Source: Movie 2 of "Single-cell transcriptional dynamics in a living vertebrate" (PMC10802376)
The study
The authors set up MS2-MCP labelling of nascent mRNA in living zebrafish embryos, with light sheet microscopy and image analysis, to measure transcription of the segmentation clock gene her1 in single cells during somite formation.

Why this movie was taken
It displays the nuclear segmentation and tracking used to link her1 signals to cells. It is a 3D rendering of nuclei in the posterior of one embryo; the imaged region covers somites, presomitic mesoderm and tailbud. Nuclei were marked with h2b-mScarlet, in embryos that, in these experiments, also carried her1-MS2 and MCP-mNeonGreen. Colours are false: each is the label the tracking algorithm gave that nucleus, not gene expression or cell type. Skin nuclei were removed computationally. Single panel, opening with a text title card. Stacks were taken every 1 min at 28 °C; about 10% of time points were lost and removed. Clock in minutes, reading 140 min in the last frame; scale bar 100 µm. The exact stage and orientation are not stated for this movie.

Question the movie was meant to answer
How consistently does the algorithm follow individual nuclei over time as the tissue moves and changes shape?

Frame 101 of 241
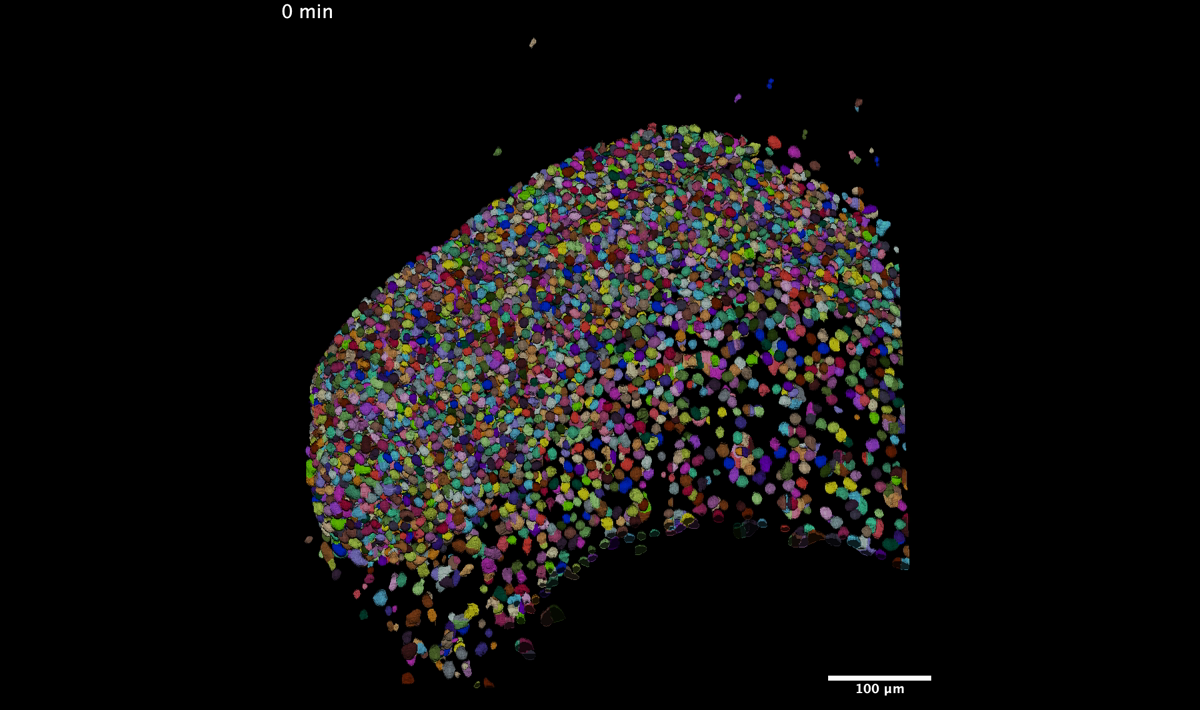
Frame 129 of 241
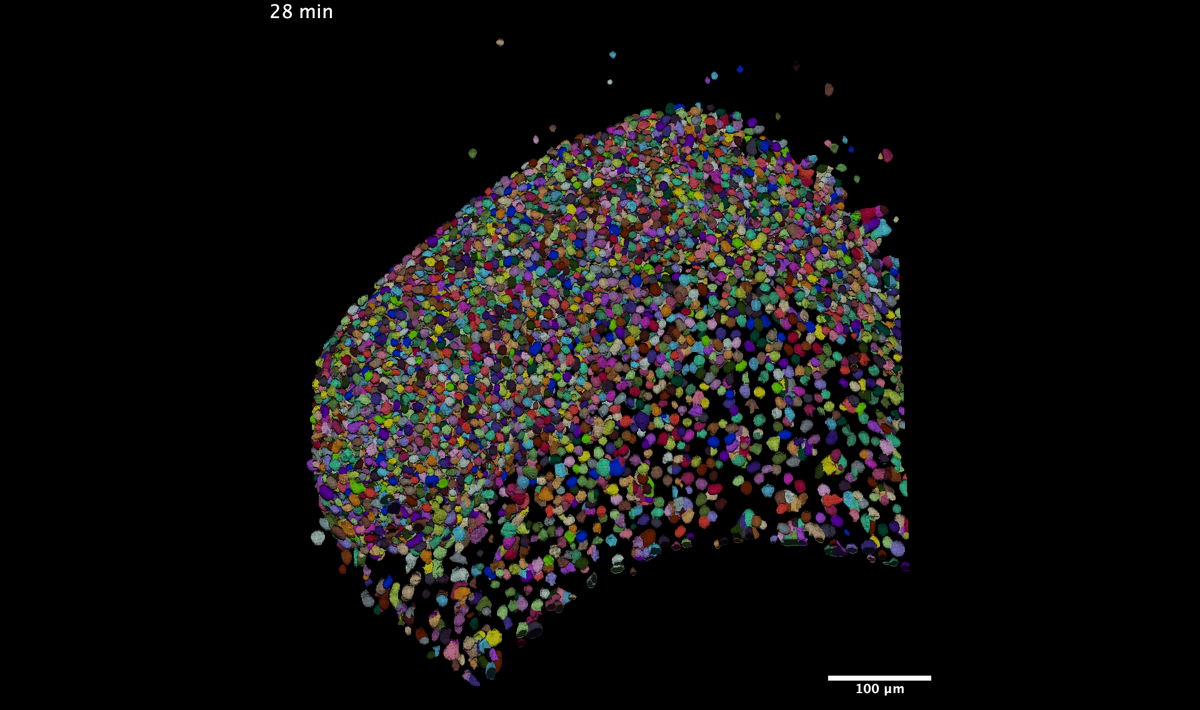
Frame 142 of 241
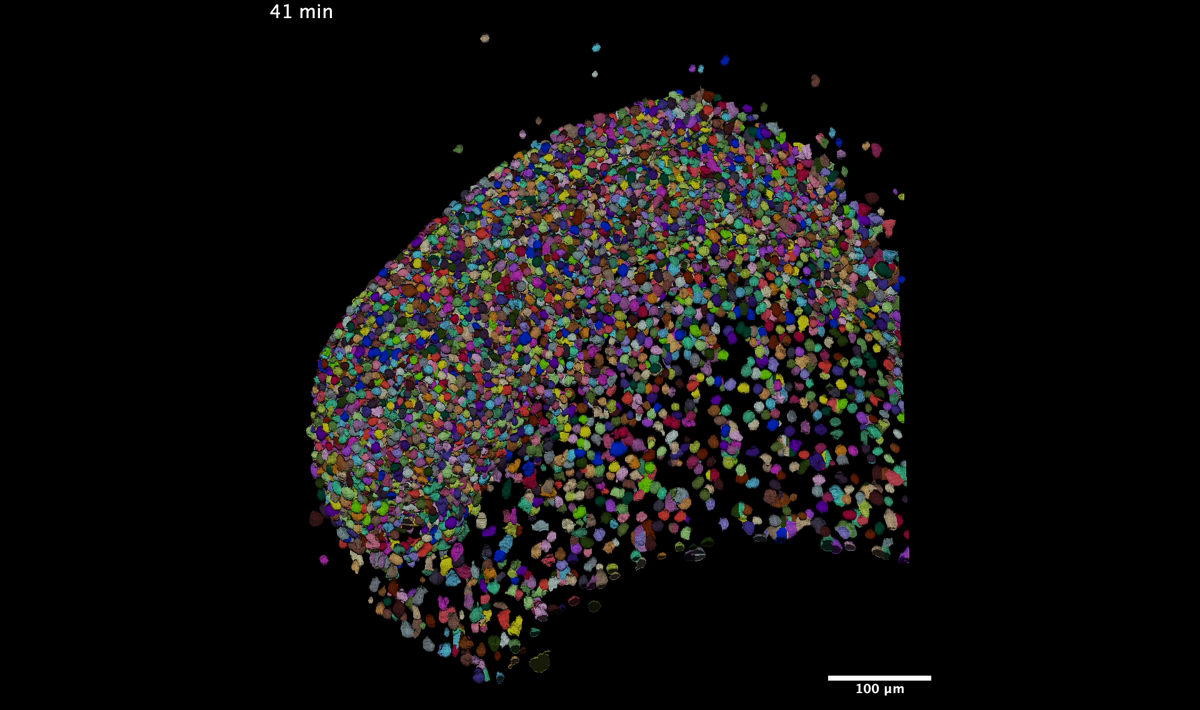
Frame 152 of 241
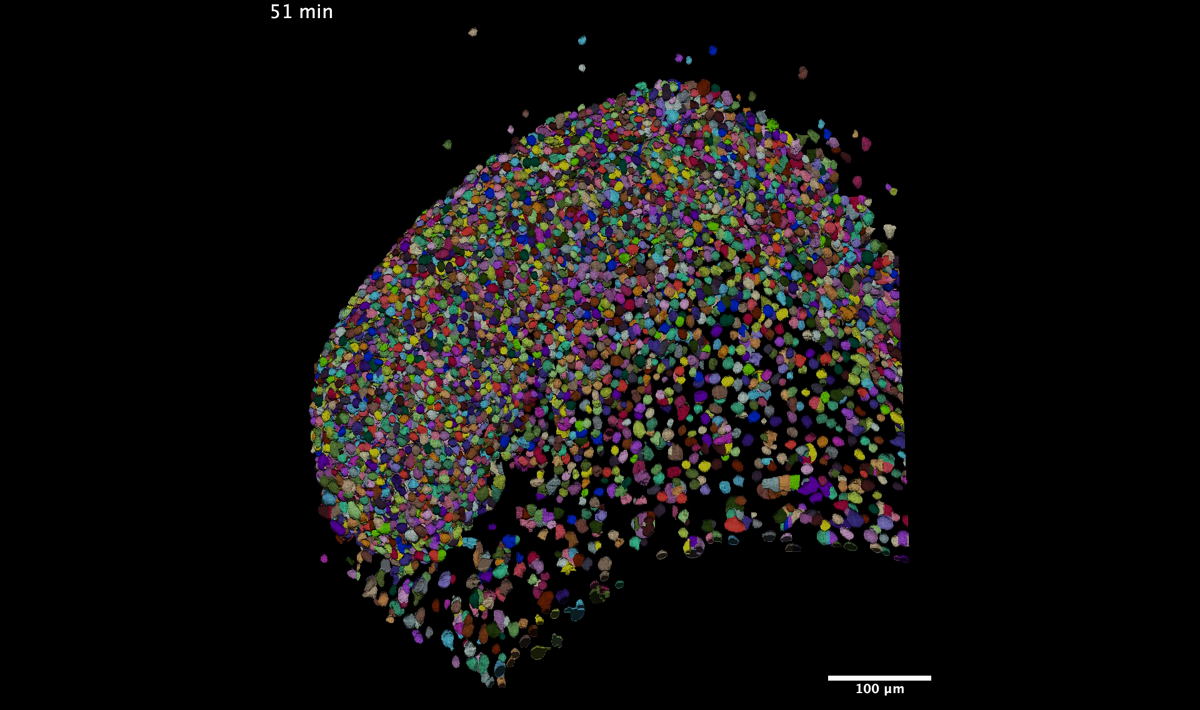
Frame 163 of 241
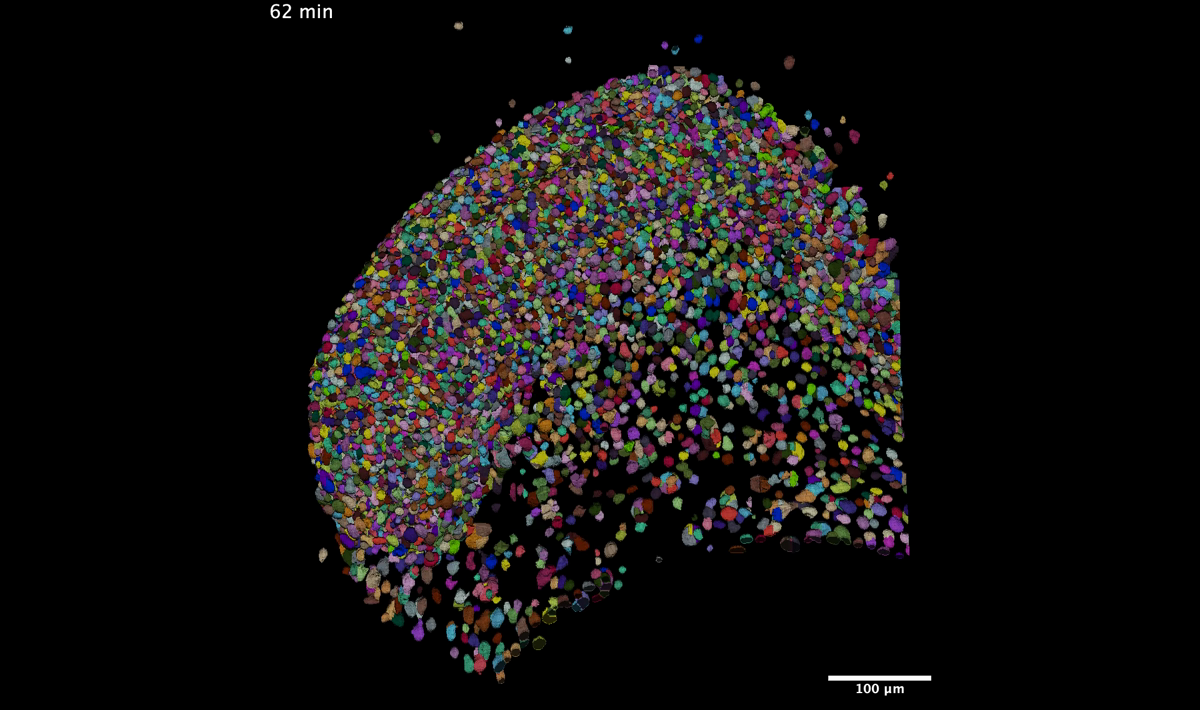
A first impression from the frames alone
Outer cells stream past a slow core for about 90 min before the tip advances. Seen: outer-side nuclei move tipward at roughly 1 µm/min or somewhat less while the core hardly moves. The tip gains little until about 90 min, advances roughly 10-25 µm by 111 min, then gains only a few µm while the inner border bulges. From other work, dorsal cells flow posteriorly and turn ventrally (PMC11845790). Inference: the cells supplied may first have gone into local packing, thickness or lateral spread, so flow and tip advance look separated in time. The onset of advance could be a change in cell routing, release from the yolk, or a change in view in depth.

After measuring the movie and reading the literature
Fish tail's late advance depends on reference point
In one zebrafish embryo, outer tail cells do stream tipward past a slower centre, but the tip's apparent 90-minute wait depends on the reference point: the trunk moves the other way until then, and relative to the trunk the tip is moving, mainly turning, from the first half hour.

The deciding test, a 3D embryo-fixed frame, cannot be run on these 2D renderings of one embryo. What follows is limited to that embryo.

The first reader saw outer tailbud cells streaming towards the tip past a slow core for about 90 minutes before the tip advanced, and suggested that incoming cells were first stored. The streaming is real. Outer nuclei outpace the core by 0.7 to 1.25 µm/min in 5 of 5 time windows, and in 5 of 5 in Movie 4, a separate grey rendering of the same data. It continues after 90 minutes.

The wait is not secure. In the colour movie the tip already moves at about 0.55 µm/min from 30 to 88 min, then 1.01. In Movie 4 the change at 90 is not resolved. What changes clearly in both is the trunk: it moves upward at almost 1 µm/min until about 85-90 min and then nearly stops. All 5 measured regions shift in the same direction then, by unequal amounts. Measured against the trunk, the tip moves in 3 of 3 windows before 90 and does not speed up at 90 in either rendering. So the image-frame onset is mainly the end of a trunk movement.

That relative motion is mostly turning. Straight-line distance between trunk and tip regions hardly grows, and a midline carried with the tissue lengthens only in its proximal part. Rigid motion explains 57-77% of tailbud velocity variance, and the her1-active domain swings about 35° between 30-45 and 105-120 min, though not before 30.

Several measurements point the other way. Chord separation rises slightly at 90 in both renderings, with intervals barely above zero. Tip motion relative to the core steps up in the colour movie but not in Movie 4. Trunk and tip speeds correlate weakly (r = 0.30). A modest real change at eversion therefore remains possible. Storage has little support: in-plane divergence is near zero, slightly negative before 90, with no switch; depth is untested.

The source passages, Figures 2-4 and supplement text read do not analyse flow or tip position. PMC7612712 already warns that the tailbud elongates and uncurls, so absolute-space tracks reflect global movement; PMC11845790 describes posterior dorsal flow feeding ventral tissue.

Verdict: ordinary turning and flow, with an apparent delay made mainly by the frame (about 75% likely). Why the trunk moves and stops is untested.

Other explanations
1. A real change in tip extension at about 90 min, such as eversion or release from the yolk. For: chord step +0.38 [0.01,0.74] and +0.26 [0.02,0.50]; tip-core vertical step +0.30 [0.07,0.52] in the main movie; a tail-yolk cavity opens late. Against: tip-core step absent in Movie 4 (-0.14 [-0.36,0.10]); tip-core sideways speed falls as the vertical rises in the main movie (step -0.28 [-0.50,-0.05]), so direction changes more than speed; proximal lengthening does not rise. Probability 0.15.
2. Incoming cells first stored by packing, thickening or spread, then released. For: flow precedes the image-frame advance. Against: in-plane divergence of the tailbud disc is near zero throughout (-0.0011 to +0.0011 per min). Its sign before 90 is slightly negative in 4 of 4 windows, the direction packing would give, but it stays so at 90-111. No uncertainty was computed. Thickness and 3D density untested. Probability 0.05.
3. Change of view in depth. Cannot be excluded in 2D; the different tip results in surface and grey renderings show that depth matters. Probability 0.05 as main cause.
4. Label flicker: outer and trunk speeds agree in grey Movie 4. Unlikely as main cause, though tip values differ between renderings.
5. Left edge fixed at x about 310 because of cropping: rotated views show rounded tissue. Rejected; contact with the mount not excluded.

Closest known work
Nearest: PMC7612712 (opened by passages). Live imaging at 14-26 somites; states that the tailbud is elongating and uncurling, so tracking cells in absolute space simply reflects global tissue movement, and that apparent direction depends on the frame. Same: the frame problem and uncurling. Different: tracked in 3D; no 90-min wait described in the passages read. Left as new: only an unresolved small change near 90 min.
PMC11845790 (opened): posterior flow in dorsal tissue, then into ventral progenitor zone, with vortices. Same direction. Different: 10-14 somites, before eversion; vortices flank the notochord in dorsal view, not necessarily the turning seen here.
PMC11829759 (opened): most tracks near dorsal progenitors are displaced ventrally. Same direction.
PMC13096779 (opened): global tailbud movement requires registration. Same source of image-frame motion.
Lawton 2013: seen only as a citation.

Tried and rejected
Tip boundary from nuclear coverage: noisy at most settings. Whole-image phase correlation: net 66 px up, 64 px left, first raised the frame issue but mixes tissues. Rigid trunk frame with rotation: tip speed highest at 60-75 min, but extrapolating rotation to the tip is unsafe. My first reading, that tip-trunk distance grows steadily, was dropped: chord distance between regions hardly changes and the relative motion is turning. Midline length as a measure of tip advance was also dropped, because its distal part shortens. Bootstrap intervals that came back undefined were recomputed. First PIV script printed nothing and was replaced. 3D density and thickness: not measurable here.

